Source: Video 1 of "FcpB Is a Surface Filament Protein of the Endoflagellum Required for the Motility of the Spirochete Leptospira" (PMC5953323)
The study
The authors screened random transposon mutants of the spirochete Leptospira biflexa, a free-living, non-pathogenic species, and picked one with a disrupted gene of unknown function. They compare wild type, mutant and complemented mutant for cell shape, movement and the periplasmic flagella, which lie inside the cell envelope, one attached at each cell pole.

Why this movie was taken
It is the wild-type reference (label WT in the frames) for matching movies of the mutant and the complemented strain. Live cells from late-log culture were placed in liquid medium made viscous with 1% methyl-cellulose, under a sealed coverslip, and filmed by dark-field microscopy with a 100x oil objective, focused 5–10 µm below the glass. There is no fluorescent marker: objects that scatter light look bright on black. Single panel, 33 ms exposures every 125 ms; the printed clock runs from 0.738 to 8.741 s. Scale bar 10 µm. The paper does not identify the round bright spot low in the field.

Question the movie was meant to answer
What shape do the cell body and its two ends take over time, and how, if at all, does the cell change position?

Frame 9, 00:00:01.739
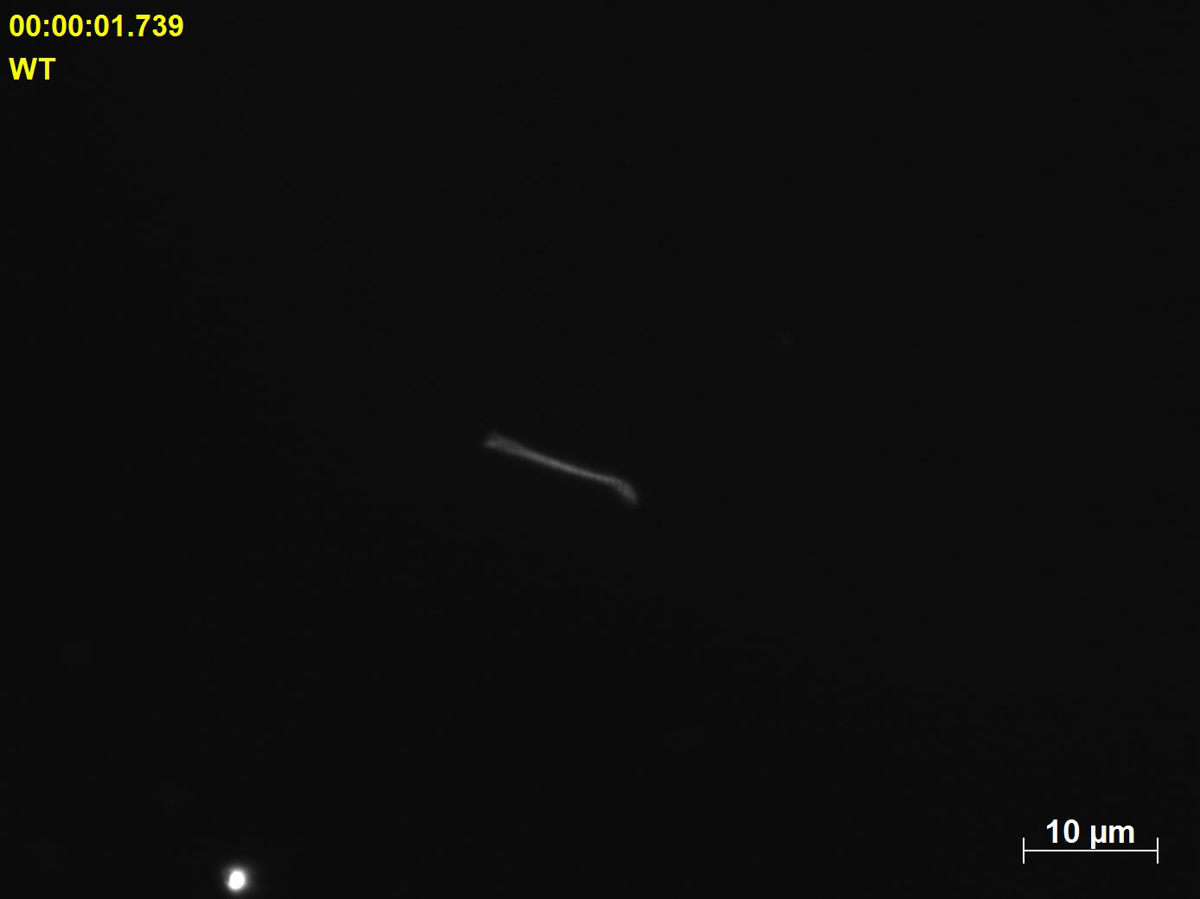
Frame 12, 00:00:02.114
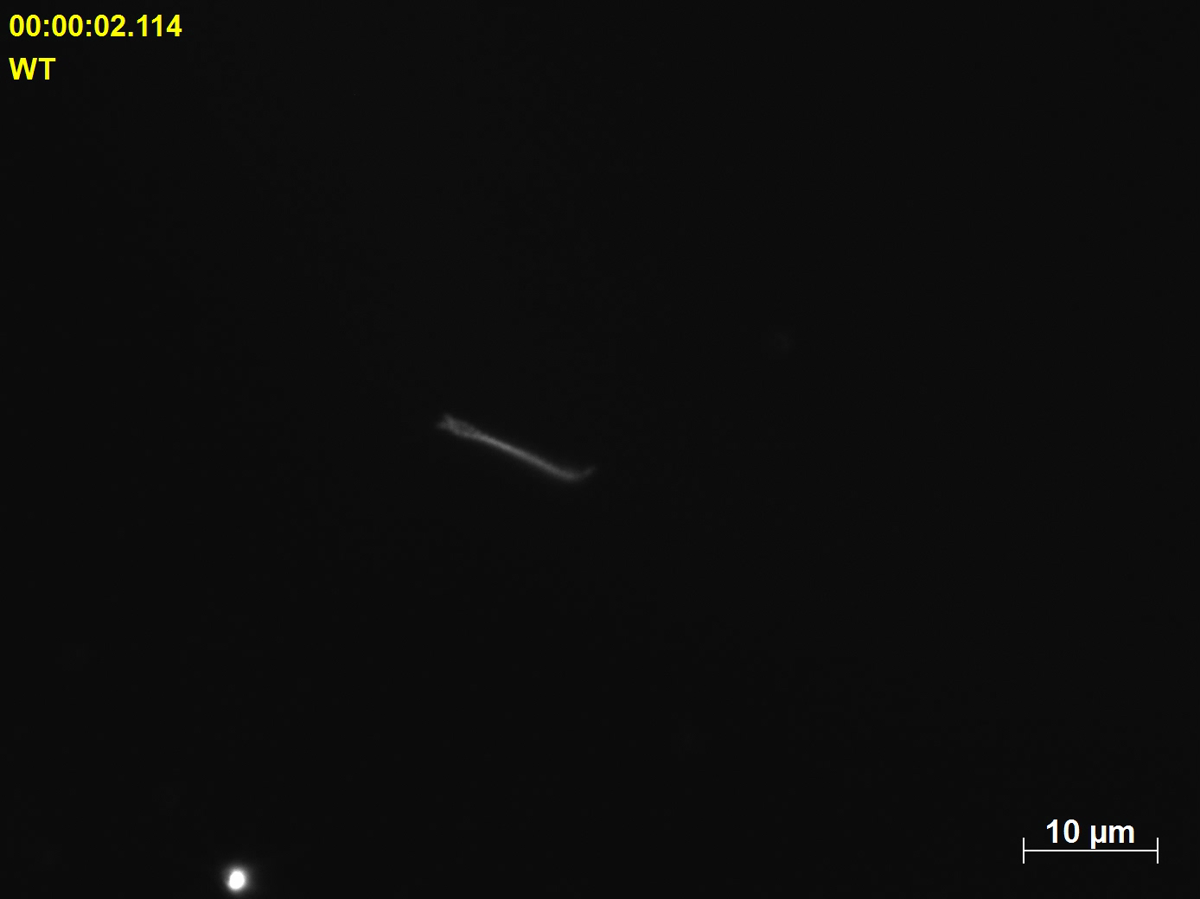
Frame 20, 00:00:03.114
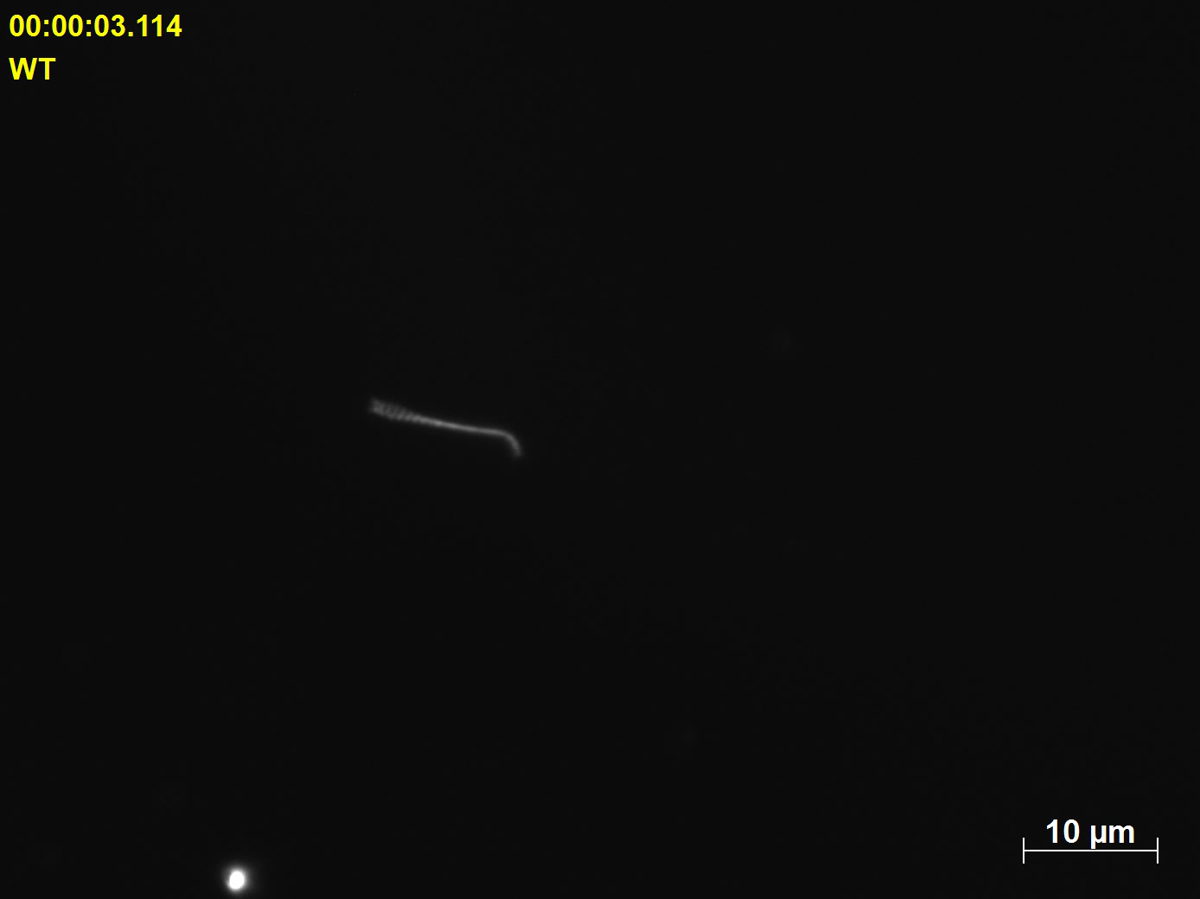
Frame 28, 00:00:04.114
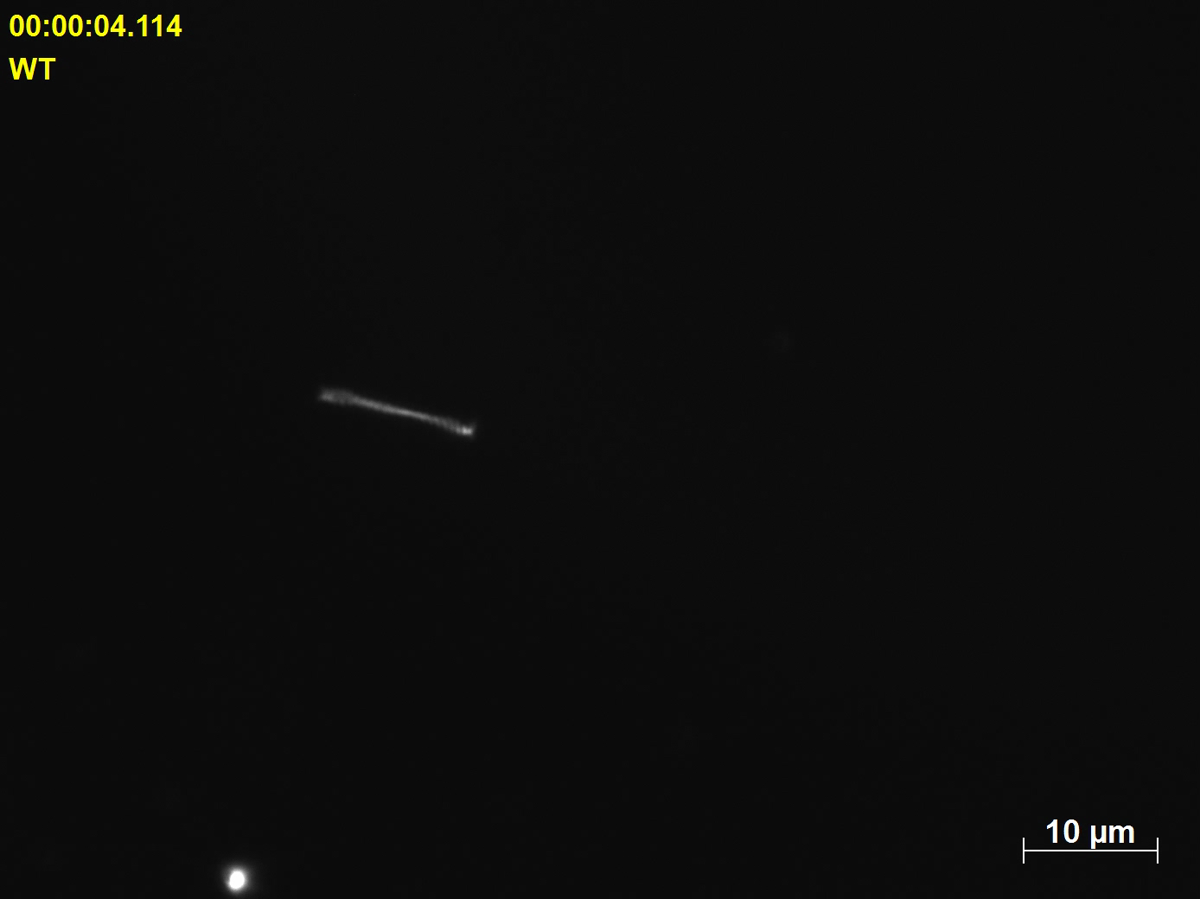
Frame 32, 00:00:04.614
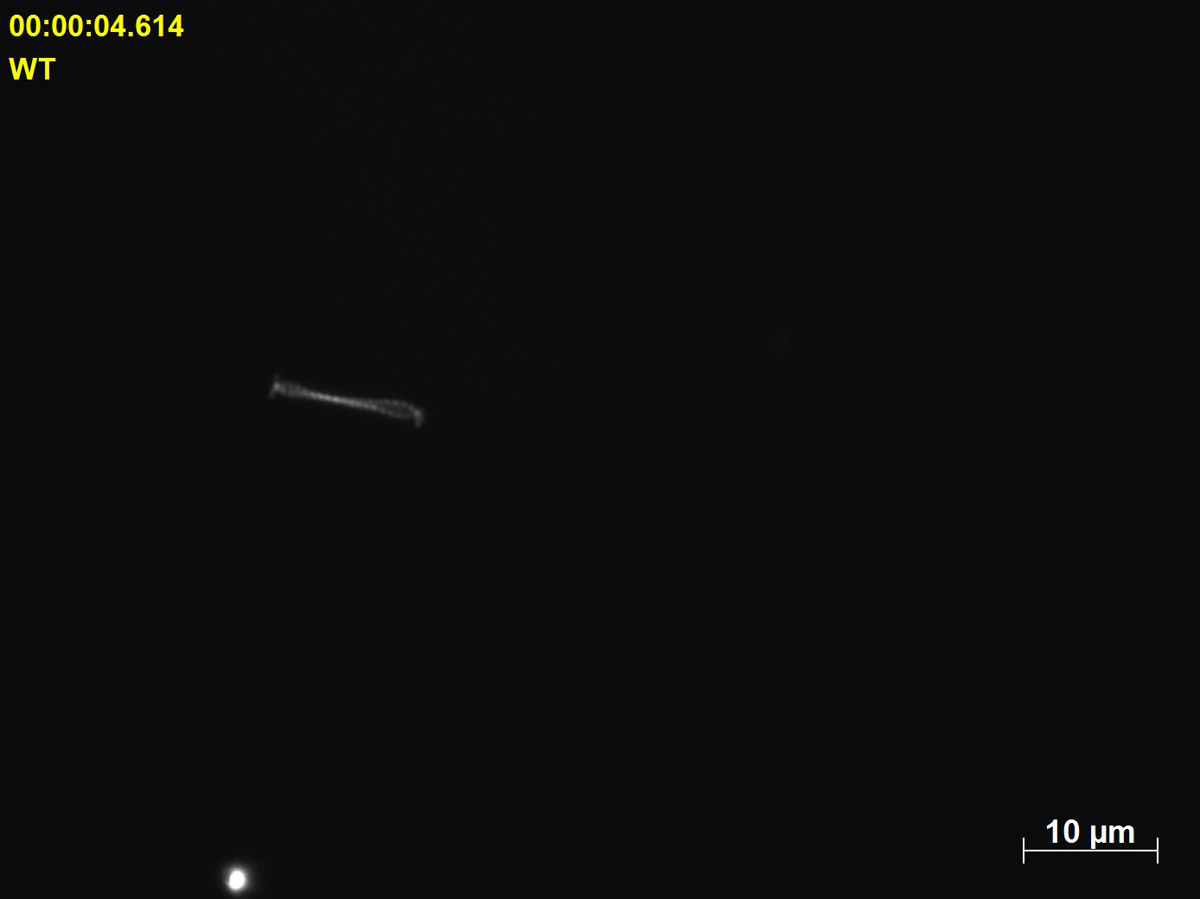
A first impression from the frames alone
Both hooks lie on the same side of the body just before travel resumes. In each readable pre-run frame (clock 1.614, 2.739, 3.614, 4.989, 6.614) both end hooks point to the same side of the body axis, giving a shallow C. Stalled poses with opposite hooks also occur (3.364, 5.739-5.989, 7.364), and the frozen pose is an S. Same-side poses without immediate travel also occur (1.239, 6.114, 7.239), so the C pose is not sufficient. It could be a mechanical gate, with the relative phase of the two poles affecting when the leading hook can convert to a spiral. It could also be a by-product of both ends starting to turn together. The sides are seen in the frames; the gate is a guess. There are only five events, the frames were picked after the fact, and the onset before the last run is too blurred to score.

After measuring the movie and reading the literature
Bent ends share a side before moving off
In one swimming Leptospira cell both hooked ends pointed to the same side shortly before all six departures that could be scored (of seven), but this is not clearly more than chance and did not show in a second strain.

Two tests the claim needs came out against it or cannot be run. A repeat in the complemented strain failed, and no movie here is fast enough to read the relative angle of the ends at the moment of departure.

A Leptospira cell has one internal flagellum at each end, and each end takes a hook or a spiral shape. Two hooks leave the cell turning in place; a leading spiral with a trailing hook makes it travel (PMC8837006). This cell alternates between these states, moving left in bursts. The first reader saw both hooks on the same side before each departure and wondered about a gate.

The poses are real: automatic scoring gives same-side hooks in 5 of 5 named frames. Departures defined by displacement alone number seven. One frame earlier, six are same-side, none opposite and one unreadable; stricter thresholds give 5/0 and 4/0. Two of the six, frames 25 and 63, are poorly resolved, and another tracking setting adds one opposite case (5/1).

The link to departure is weaker than it looks. Same-side poses are already 46-61% of readable slow frames. The circular-shift value of 0.015 only says that one frame is the best of 65 lags. Shuffling whole pose episodes gives p = 0.037, 0.058 and 0.093 by threshold, 0.09-0.16 without the two weak frames, and up to 0.28 if either of two lags is allowed. The idea also came from this movie. For it, 9 of 16 same-side slow frames against 1 of 11 opposite ones were followed by advance, but four of the opposite frames are one frozen pose (40-43).

A gate is not supported. Between the frame before onset and the onset frame, the trailing hook swaps side in 3 of 7 departures and clearly keeps it in 2, so the earlier pose need not be the pose at onset. In Video 3, starts follow same-side and opposite poses in ratios from 3/2 to 1/5, p 0.52-0.99. That cell turns on the spot, and the mutant has weak hooks and few starts, so neither is a full control.

I judge mostly coincidence (about 75%), then a by-product of motor activity (about 17%), a gate (about 4%) or measurement error (about 4%). Causes are inferred.

The source paper says only that ends are hook- and spiral-shaped in the passages read; its wild-type still shows opposite hooks. What remains new is hook side before departure in one cell. Three key older papers were unreadable. Many cells filmed at several hundred frames per second would settle it.

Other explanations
1. State by-product (about 17%): opposite poses here include long frozen states (40-43; also 54-55), so motor activity rather than angle would predict departure. For: 1 of 11 opposite against 9 of 16 same-side frames were followed by advance, four of the opposite being one pose; significance weakens when poses are merged. Against: 6 of 6 readable onsets still come from same-side episodes out of 11 same/6 opposite. Motor activity was not measured.
2. Mechanical gate from the relative angle of the poles (about 4%). For: 6 of 6 readable onsets of 7. Against: trailing hook swaps within one frame in 3 of 7 departures, Video 3 starts also come from opposite poses, projection is 2D. The needed test, phase at onset in many cells at high frame rate, cannot be run here.
3. Measurement artefact (about 4%): out-of-plane hooks or centroid shifts. For: f25 and f63 are poorly resolved; tip-midpoint tracking at 0.6 µm gives 5/1. Against: tip-midpoint at 0.75 µm gives 6/0; raw frames show the sides; no repeated frames.

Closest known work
Nearest opened: PMC8837006 (review, passages). Same: spiral-hook cells swim, hook-hook and spiral-spiral cells turn without net migration, viscous media raise switching; it says whether the ends switch together or at random is unresolved. Left as new: only the relative side of the two hooks before departure, seen in one cell.
PMC7434897 (passages): reversals at a gel, suggests mechanical signalling between ends; not hook side.
PMC7225975 (review, passages): asymmetric rotation and synchronised reversal thought to be required; not hook side at onset.
PMC5892894 (passages): ends interchange hook and spiral, likely by flagellar reversal.
Not readable: PMC3907252 (Nakamura 2014), PMC1914434 (Kan and Wolgemuth 2007), PMC54227 (Goldstein and Charon 1990). Takabe 2017 on coordinated cell-body rotations was seen only as a citation. Any of these may hold the result.

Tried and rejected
A first hook score from the global mid-body axis missed visible hooks such as the left of 17 and right of 48; the local score recovers all five named frames. Circular shifting was run but is equivalent to scanning lags, so it was replaced by shuffling pose episodes, with and without the weak frames. An episode count made by eye gave 0.025 (11 same/7 opposite); the scripted count is 11/6 and p 0.037, so the former is dropped. The same analysis in Videos 3 and 2 found no effect. Eight literature searches gave no match. Repeated frames were excluded.

